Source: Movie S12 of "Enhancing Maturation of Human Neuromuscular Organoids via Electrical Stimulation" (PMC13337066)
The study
The authors grow neuromuscular organoids (NMOs), which contain spinal cord neurons and skeletal muscle, from human induced pluripotent stem cells. They expose some to repeated electrical pulses for about a month (day 30 to day 60) and compare them with organoids that never receive pulses.

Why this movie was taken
It is the non-paced control, at day 60, for two trained groups (stable or increasing pulse settings). No pulses or drugs are applied during filming. The line appears to be WTC-11 with GFP-tagged titin, but the view looks like transmitted light, so no fluorescent marker is shown. One organoid sits in a thin layer of medium to limit drift; a 10x objective with 4.5x zoom is aimed at an outer edge so that the organoid fills roughly half the frame. Original recordings last 10 min at 0.096 s per frame; how this file's playback maps onto that is not stated. Single panel, no clock, scale bar 50 µm. The printed label reads "spontaneous contraction". Movie S8 has the same caption.

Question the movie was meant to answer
How does the border of an untrained organoid behave over time without stimulation?

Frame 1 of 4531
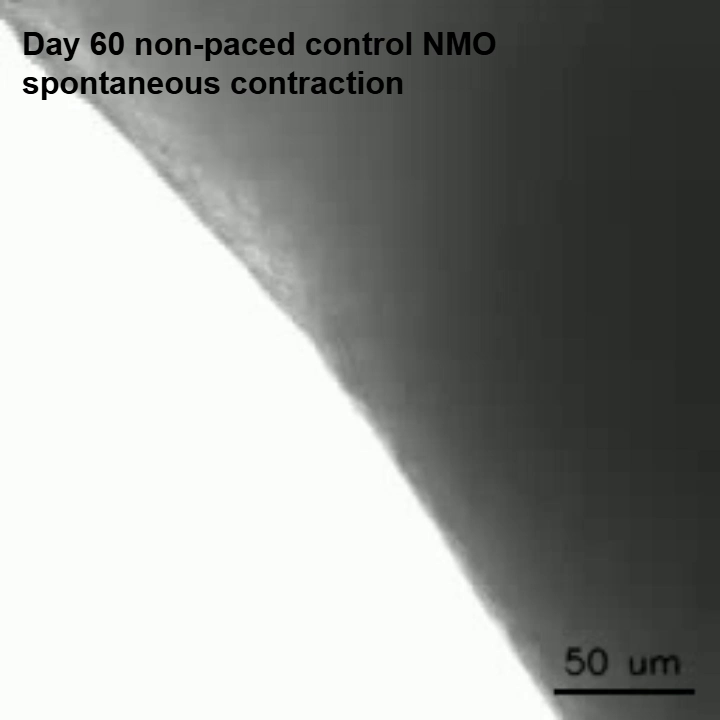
The organoid is a self-organised piece of human tissue in which spinal cord neurons and skeletal muscle fibres have grown together for 60 days. In NMOs described in other work, both lineages arise from neuromesodermal progenitors, and motor axons form acetylcholine-releasing junctions on the muscle. Normally a motor neuron spike depolarises the fibre, calcium leaves the sarcoplasmic reticulum, and sarcomeres shorten within a fraction of a second. Spinal network activity can drive this without outside input, although immature fibres can also twitch on their own. Because nothing is stimulated here and no drug is added, the recording tests how much movement this never-paced tissue generates itself, with the border as the readout: fibres pulling inside should tug or indent it.

For now the tissue is intact and compact. Its margin is continuous and gently curved, with a slight bend midway and no cells visibly shedding. Light passes through a thinner, finely textured rim but is almost wholly blocked deeper in, where the tissue is thick, so fibres, neurons and junctions cannot be identified, and muscle may or may not lie under this stretch of edge. One frame cannot distinguish rest from contraction; this outline is simply the reference for later displacement.

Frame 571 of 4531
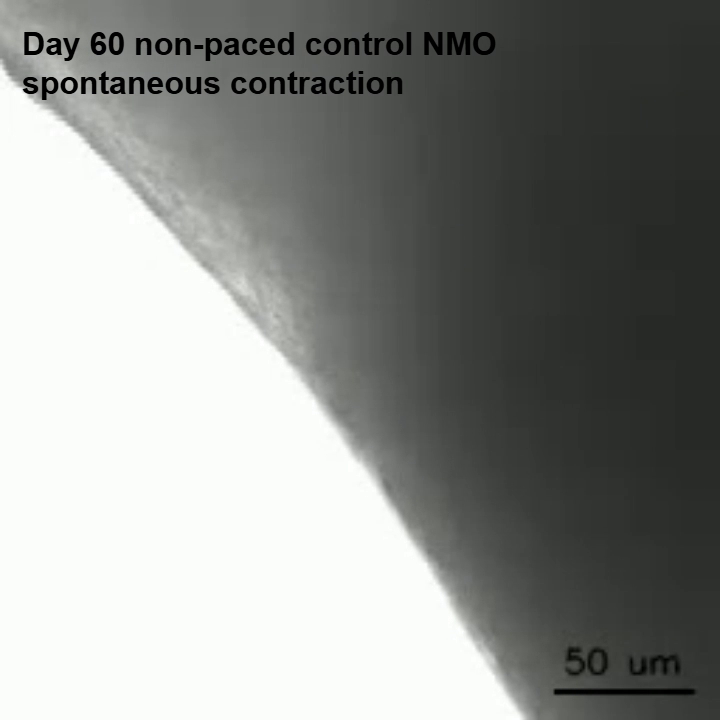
The organoid probably drifted as a whole rather than contracting. Its margin advanced about 10 µm into the medium, by a similar amount along the whole visible edge, and the textured rim tissue travelled with it. The advance built up in the same direction throughout, with no rebound.

Shortening fibres would be expected to pull locally, dimpling or shearing the surface and then letting it recoil as calcium is pumped back into the sarcoplasmic reticulum. Here the tissue keeps nearly the same contour, with the mid-edge bend perhaps slightly softened, so nothing points to a group of fibres pulling against its neighbours. Passive sliding or slight rolling of the organoid in its thin layer of medium is the simplest explanation. Slow relaxation of tone or swelling could also push the border outward, and the hidden far side prevents excluding them. Followed every eight frames, the lower border never steps inward by more than about 0.1 µm. Muscle here was therefore mechanically quiet at this edge, apart from any twitch that was over within a few frames or too weak to reach the surface.

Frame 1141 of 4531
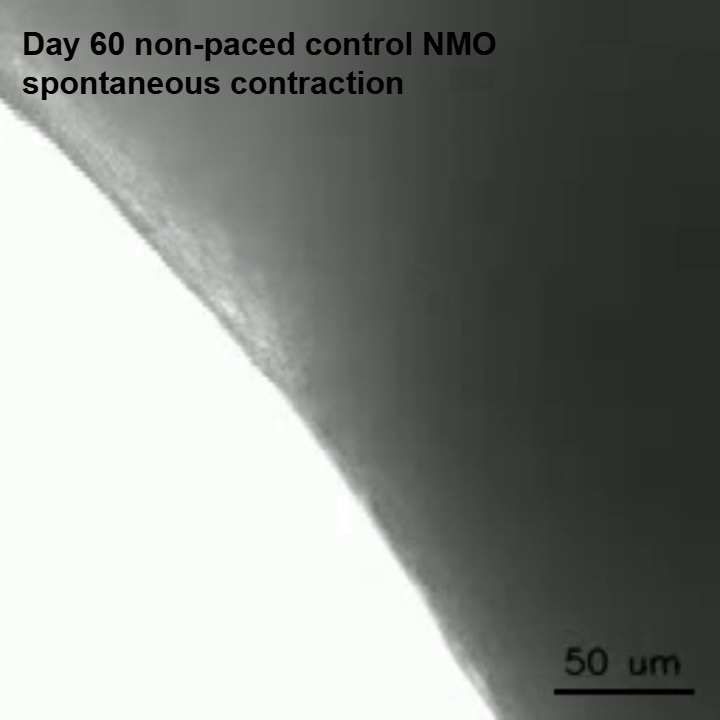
The organoid keeps sliding as one piece, with no visible sign of muscle shortening at this border. The margin has moved roughly another 8–9 µm into the medium, slightly more slowly than in the previous interval. The bright rim patch and the mid-edge bend travelled together and stayed about the same distance apart, so this stretch of tissue was carried along with little stretching or compression.

The rim also shifted partly along its own border, which favours passive translation or slight rolling over the swelling or slow loss of tone considered earlier: uniform swelling should push the surface mainly outward and spread landmarks apart. A slow pull from muscle on the hidden far side remains possible.

A twitch would normally displace tissue within a fraction of a second and then recoil. No pull, dimple or rebound appears at eight-frame spacing, so only a contraction that was both small and over within a few frames could have escaped notice.

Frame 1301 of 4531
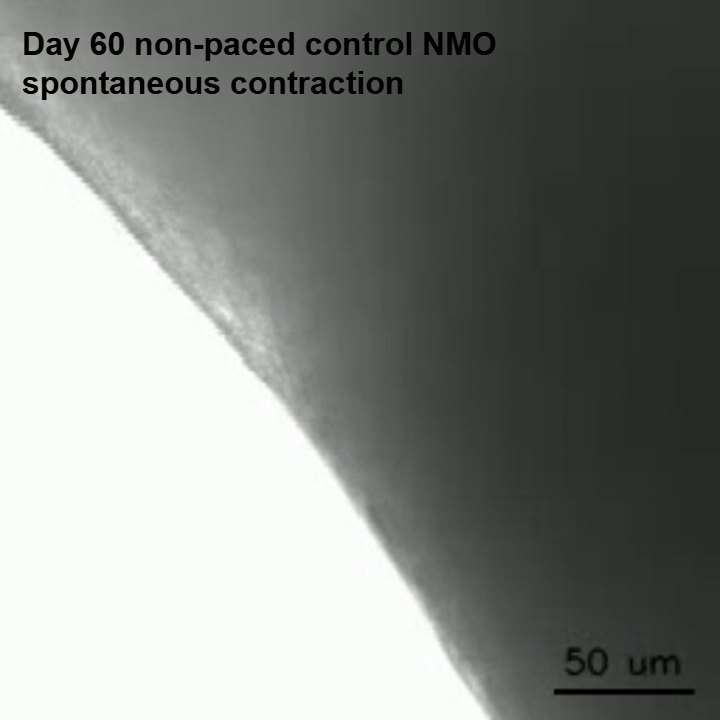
This stretch of the organoid still shows no muscle-driven movement, and the slow slide continues. The border has advanced only about 2 µm into the medium, in proportion to the shorter interval, so the pace is roughly unchanged. The bright rim patch and the mid-edge bend moved with it, leaving the contour almost the same.

A burst of motor neuron firing that recruited fibres here should interrupt that drift with a faster inward pull, followed by relaxation. No such jump or recoil appears at eight-frame spacing: the lower border's step-to-step variation stays near 0.1 µm. A contraction large enough to move this border by a few tenths of a micrometre and last more than a few frames is therefore unlikely to have happened. Quiet neurons, immature neuromuscular junctions, weak fibres, or simply little muscle beneath this edge could each explain the stillness, and transmitted light cannot separate them.

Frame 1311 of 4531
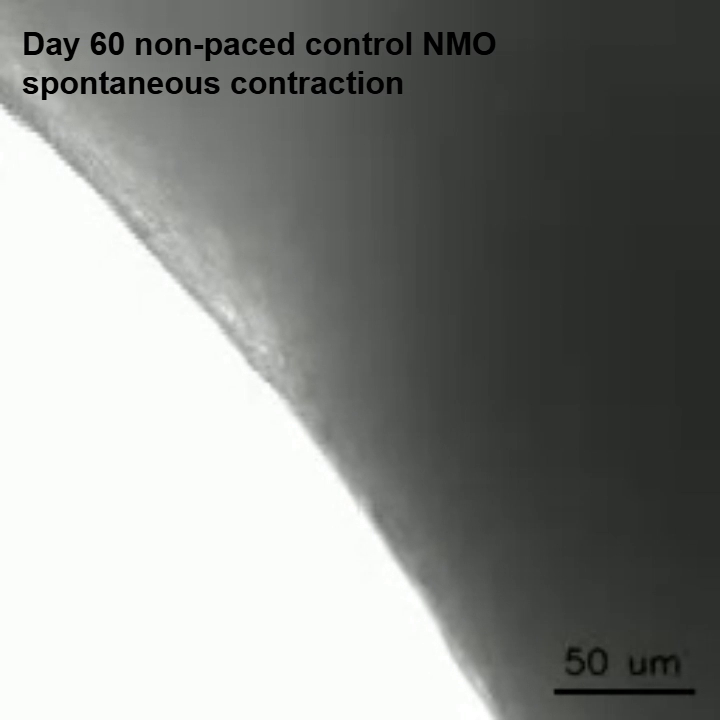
The organoid's first candidate contraction has now appeared: its border has stopped sliding outward and pulled back into the tissue. The lower border retreated about 1.5 µm and the middle slightly over 1 µm within about ten frames, whereas the outward slide needed well over 100 frames to cover that distance. A very small start in the lowest tissue came before the main pull, and the edge remains retracted, so no relaxation is visible yet.

The whole visible edge moved, but unevenly. Retraction was largest in the lower border and fell smoothly to about 0.8 µm beside and beyond the bright rim patch, while the dark notch also moved partly along the margin toward the patch. Such uneven displacement fits fibres shortening toward the lower end of this stretch or deeper in, better than passive drift. A tilt or roll of the organoid, perhaps from contraction on its hidden side, would also give a smooth gradient and remains possible.

Spinal motor neurons may have triggered this, or fibres may have fired on their own; the outline cannot tell. Recoil as calcium returns to the sarcoplasmic reticulum would strengthen the case for a twitch.

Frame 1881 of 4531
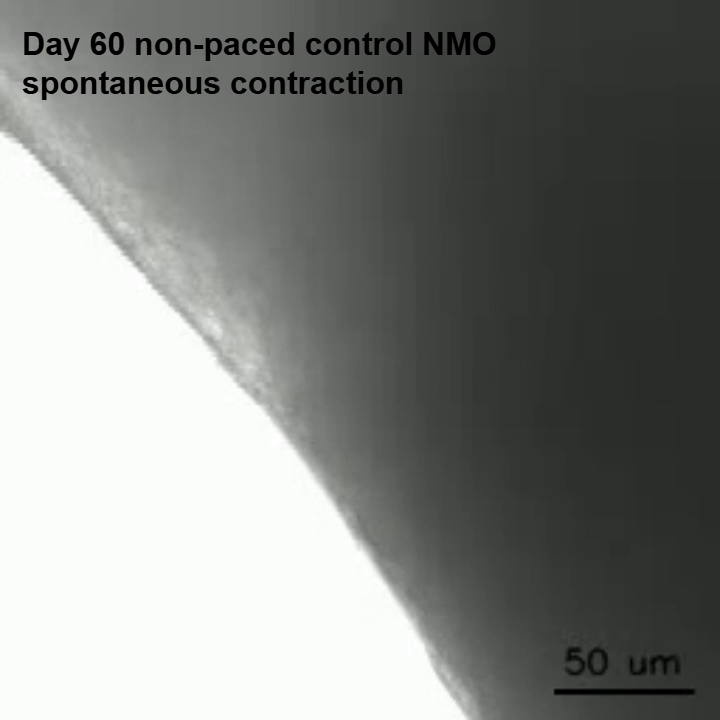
The organoid has relaxed after its candidate contraction and gone back to sliding slowly as a whole. The retracted border sprang back by about half within roughly 25 frames and had nearly rejoined its earlier drift line after about 50. The pull itself had arrived within about ten frames, so this is the fast-rise, slower-fall course expected of muscle: fibres shorten abruptly, then lose tension as calcium is pumped back into the sarcoplasmic reticulum and stretched neighbouring tissue pulls the edge out. That return supports a brief contraction over a permanent shift.

Over the whole interval the border advanced about 7–8 µm, including the recovered ground. After the recoil, the bright rim patch, the notch and the margin travelled together with little change in contour, which fits passive translation or rolling. No second inward pull appears at eight-frame spacing, so the fibres were not driven repeatedly here. A transient tilt of the organoid still cannot be excluded.

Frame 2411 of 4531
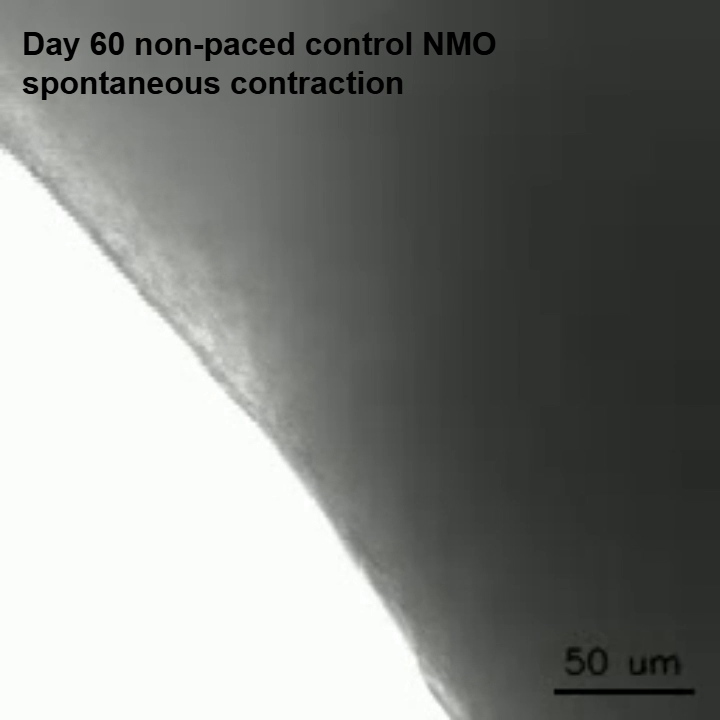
The organoid has gone quiet again and keeps sliding passively, now more slowly. The border advanced about 5 µm into the medium, a little over half the pace of the opening intervals. The bright rim patch and the notch moved with it, and the contour barely changed. A decelerating slide fits an organoid settling in its thin layer of medium, although a slow loss of muscle tone could also taper off like this.

No second inward pull occurred: at eight-frame spacing the lower border takes no inward step above about 0.1 µm. The first pull took about 50 frames to recover, so a similar one would have been seen, and the earlier retraction remains a single candidate event. Activity strong enough to move this edge is therefore sparse. The motor neurons may fire rarely, their junctions may transmit weakly, or little working muscle may lie near this edge. The outline cannot distinguish these.

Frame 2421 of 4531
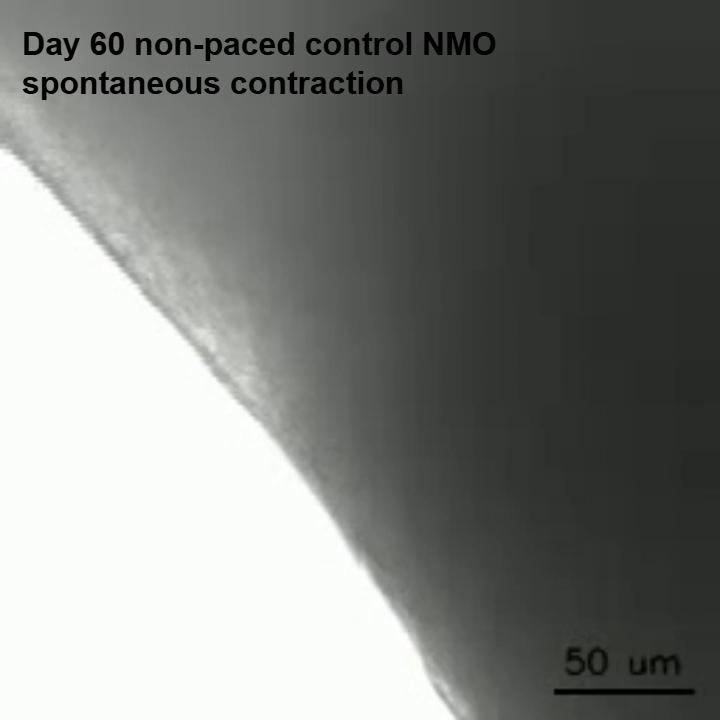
A second candidate contraction has probably occurred, so the earlier retraction is no longer a single event. The lower border pulled back about 1.5 µm into the organoid, abruptly and within a few frames, and was still retracted at the end of the interval. The notch shifted along the margin toward the bright rim patch, while the border beside and beyond the patch retreated roughly half as far.

The uneven pull, with the lower border moving most and the displacement fading smoothly along the edge, closely resembles the first event. Its recurrence makes a chance bump less likely and suggests the same fibre group shortening toward the lower end of this stretch or just outside it. The abrupt onset fits calcium release throughout those fibres far better than settling or swelling. A tilt driven by contraction on the hidden side could look similar.

The two pulls lie about 1,100 frames apart with no comparable inward movement between them. This shows sparse activity but does not establish a rhythm. Motor neuron bursts or self-excited fibres could produce it.

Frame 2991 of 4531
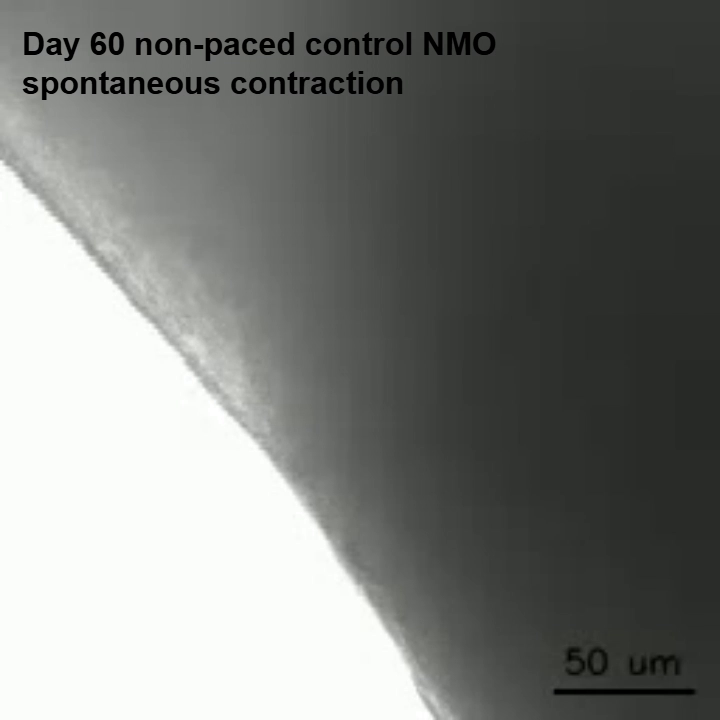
The organoid has relaxed after its second pull as briskly as after the first. The lower border lost about a third of its retraction within the first several frames, about half within roughly 20, and was back on its earlier drift line after about 50. The part that had retracted most sprang back furthest, as expected if fibres there lost tension while calcium was pumped back into the sarcoplasmic reticulum and stretched neighbouring tissue pulled the edge out. The similar time course of two recoveries makes a repeatable contraction more likely than a random nudge, although a transient tilt would also recover.

After that the tissue slid outward almost uniformly. The whole edge advanced about 5–5.5 µm over the interval, with the lower border and the rim beside the bright patch moving alike, so there is no sign of lasting stretch, slowly fading tension or rotation. No third pull appears at eight-frame spacing, which still fits sparse activity.

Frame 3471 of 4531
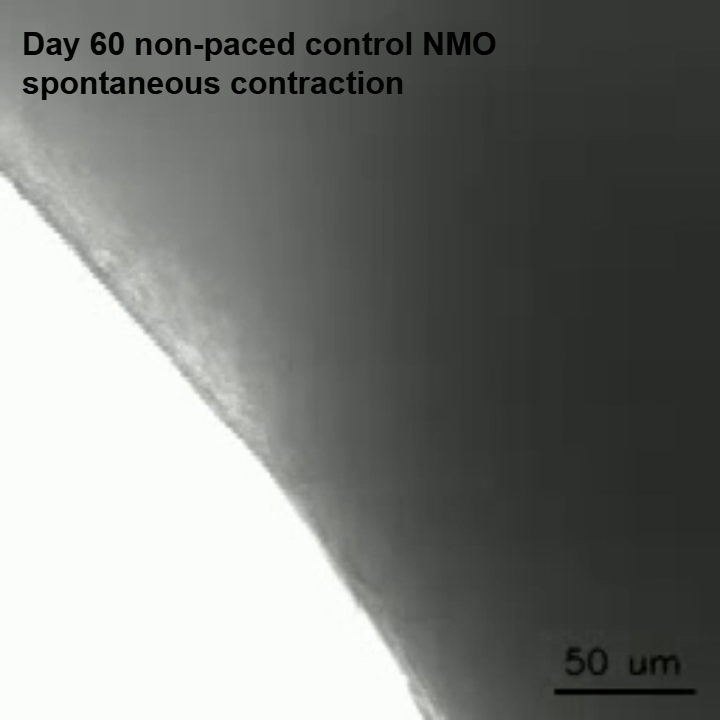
The organoid is in another quiet stretch, still sliding as one piece, with its second pull fully recovered. The border advanced about 3–3.5 µm into the medium, slightly more slowly than before. The bright rim patch and the notch travelled with it, also shifting along the margin, so this rim tissue was carried with little stretching.

The lower border moved about as far as the border beside the patch, as it did in the previous interval, so the uneven movement is confined to the brief pulls. That favours active shortening, or a brief tilt, superimposed on a separate uniform drift over a continuing slow rotation.

No third pull appears. The lower border made two inward steps of only about 0.2 µm, far smaller than the earlier pulls and too close to the noise to call twitches. Contractions large enough to move this edge are therefore infrequent. Spinal output reaching these fibres may be sparse, or weak twitches may be absorbed by surrounding non-contractile tissue.

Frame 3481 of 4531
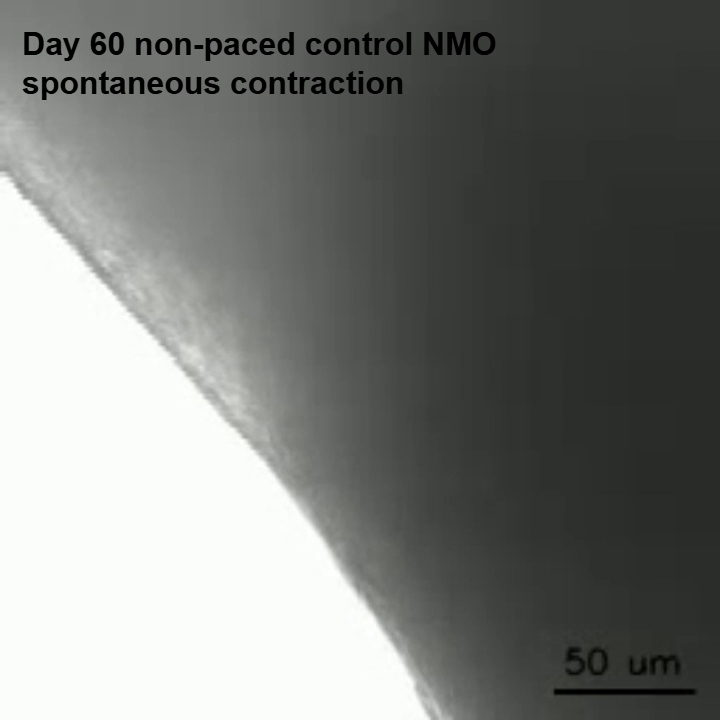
A third probable contraction has occurred. The lower border pulled back about 2 µm into the organoid, largely within seven frames, and is still retracted. The notch shifted along the margin toward the bright rim patch, while the tissue beside the patch moved about half as far and the rim beyond it less still, slightly sharpening the bend between them. This repeats the pattern of the earlier pulls, is the largest of them, and undoes much of the preceding slow outward slide, so the same group of fibres probably shortened again after synchronous calcium release.

The three pulls are about 1,100 and 1,060 frames apart, with no comparable inward movement between them, so a slow rhythm is plausible, although two intervals cannot establish one. Periodic bursts from the spinal network could recruit many fibres together. Electrically coupled immature fibres firing by themselves could also do this, and only blocking transmission would separate the two. A uniform jolt fits the uneven movement poorly, but tilting driven by hidden muscle remains possible. Relaxation has not yet appeared.

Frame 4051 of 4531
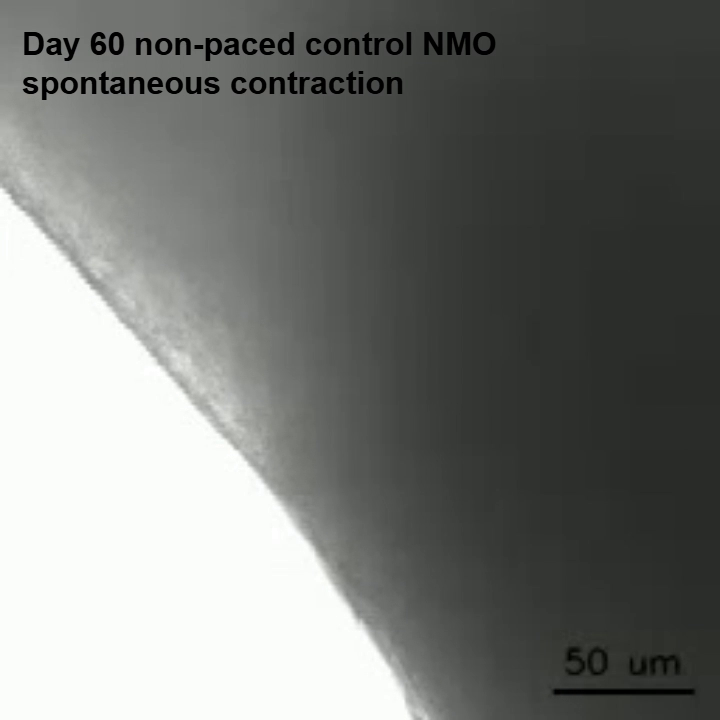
The organoid has relaxed after its third pull and returned to passive sliding. The lower border recovered about half of its retraction within roughly 30 frames and nearly all of it within 70–80, somewhat longer than after the two smaller pulls. Over the interval it advanced about 5 µm, slightly more than the rim beside the bright patch. Roughly 2 µm of that made good the retraction, leaving a slide close to the slow pace of the previous quiet stretch. The notch moved back away from the patch as the border recovered, then travelled gradually with the tissue. That early return fits fibres releasing tension as calcium is pumped back into the sarcoplasmic reticulum and stretched neighbouring tissue springs back, as after both earlier pulls. A transient roll could still mimic it.

No fourth pull occurs, but this does not test the suspected slow rhythm: intervals of about 1,060–1,100 frames would put the next one just beyond the end of the recording. Whether neurons or the fibres themselves set the timing remains open.

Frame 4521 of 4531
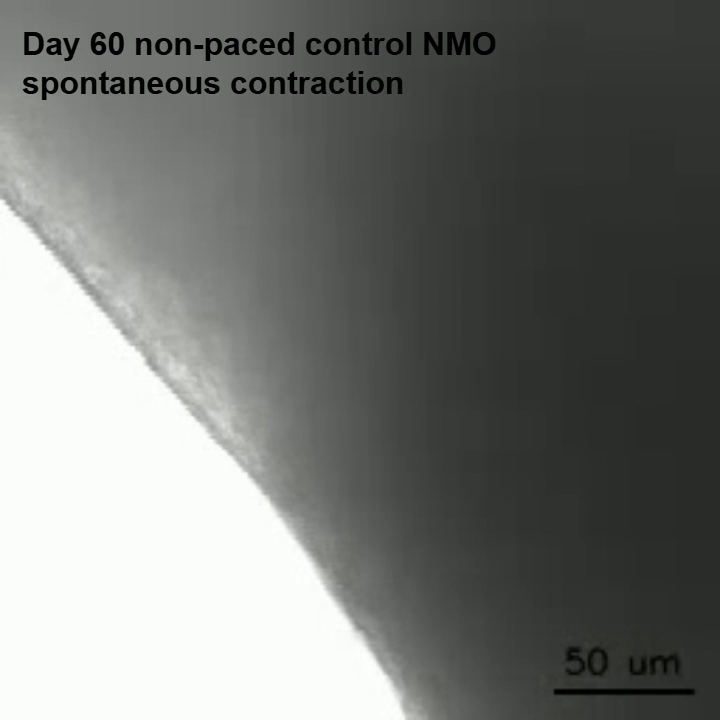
The organoid is resting and still sliding slowly as one piece. Its border advanced only about 2.5–3 µm into the medium, by nearly the same amount along the whole visible edge and a little slower than in the previous quiet stretch. The bright rim patch travelled with it and the bend kept its shape, as expected of settling tissue carried without much stretching.

No fourth pull occurs in this interval. The lower border never steps inward by more than about 0.1 µm, and a brief softening of the rim texture midway came without any movement of the edge, so it was not a twitch. The long gap since the third pull therefore remains compatible with the earlier spacing.

The untrained organoid shows sparse, small probable contractions, each moving this edge by about 1–2 µm against a larger passive drift. Infrequent motor neuron bursts or self-excited fibres could both explain them. The outline alone cannot show whether immature junctions, weak muscle or little muscle here limits the activity.

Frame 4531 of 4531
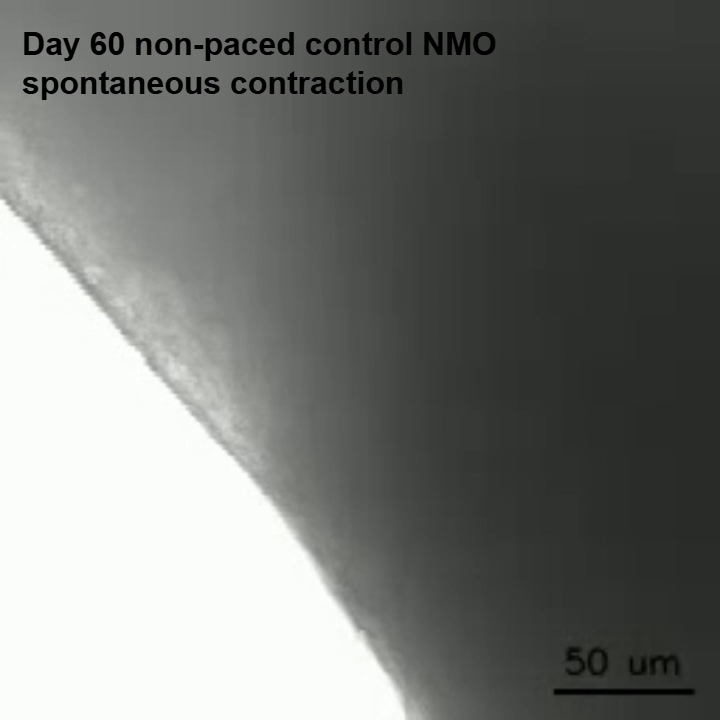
The organoid ends the recording with no full fourth contraction, but its lower border has just stopped sliding outward and edged back by about 0.3–0.4 µm. The movement is graded along the edge like the earlier pulls: the lower border shifts most, while the bright rim patch and the margin beside it stay in place. It is about a fifth of the size of the earlier pulls and well above the usual step-to-step variation. It resembles the small start in the lowest tissue that came just before the first pull. The notch has not clearly travelled toward the patch, as it did in the three pulls. It could be fibres beginning to shorten, or a chance fluctuation, and the recording stops before it can grow or fade.

The movie ends about 1,050 frames after the third pull, just short of the earlier spacings of roughly 1,060 and 1,100 frames. This ending therefore neither establishes nor refutes a slow rhythm, although a pull starting here would fit it. Overall, the never-paced tissue probably made three small contractions on its own. Whether spinal motor bursts or self-excited fibres drove them would need calcium imaging or a block of acetylcholine receptors to resolve.

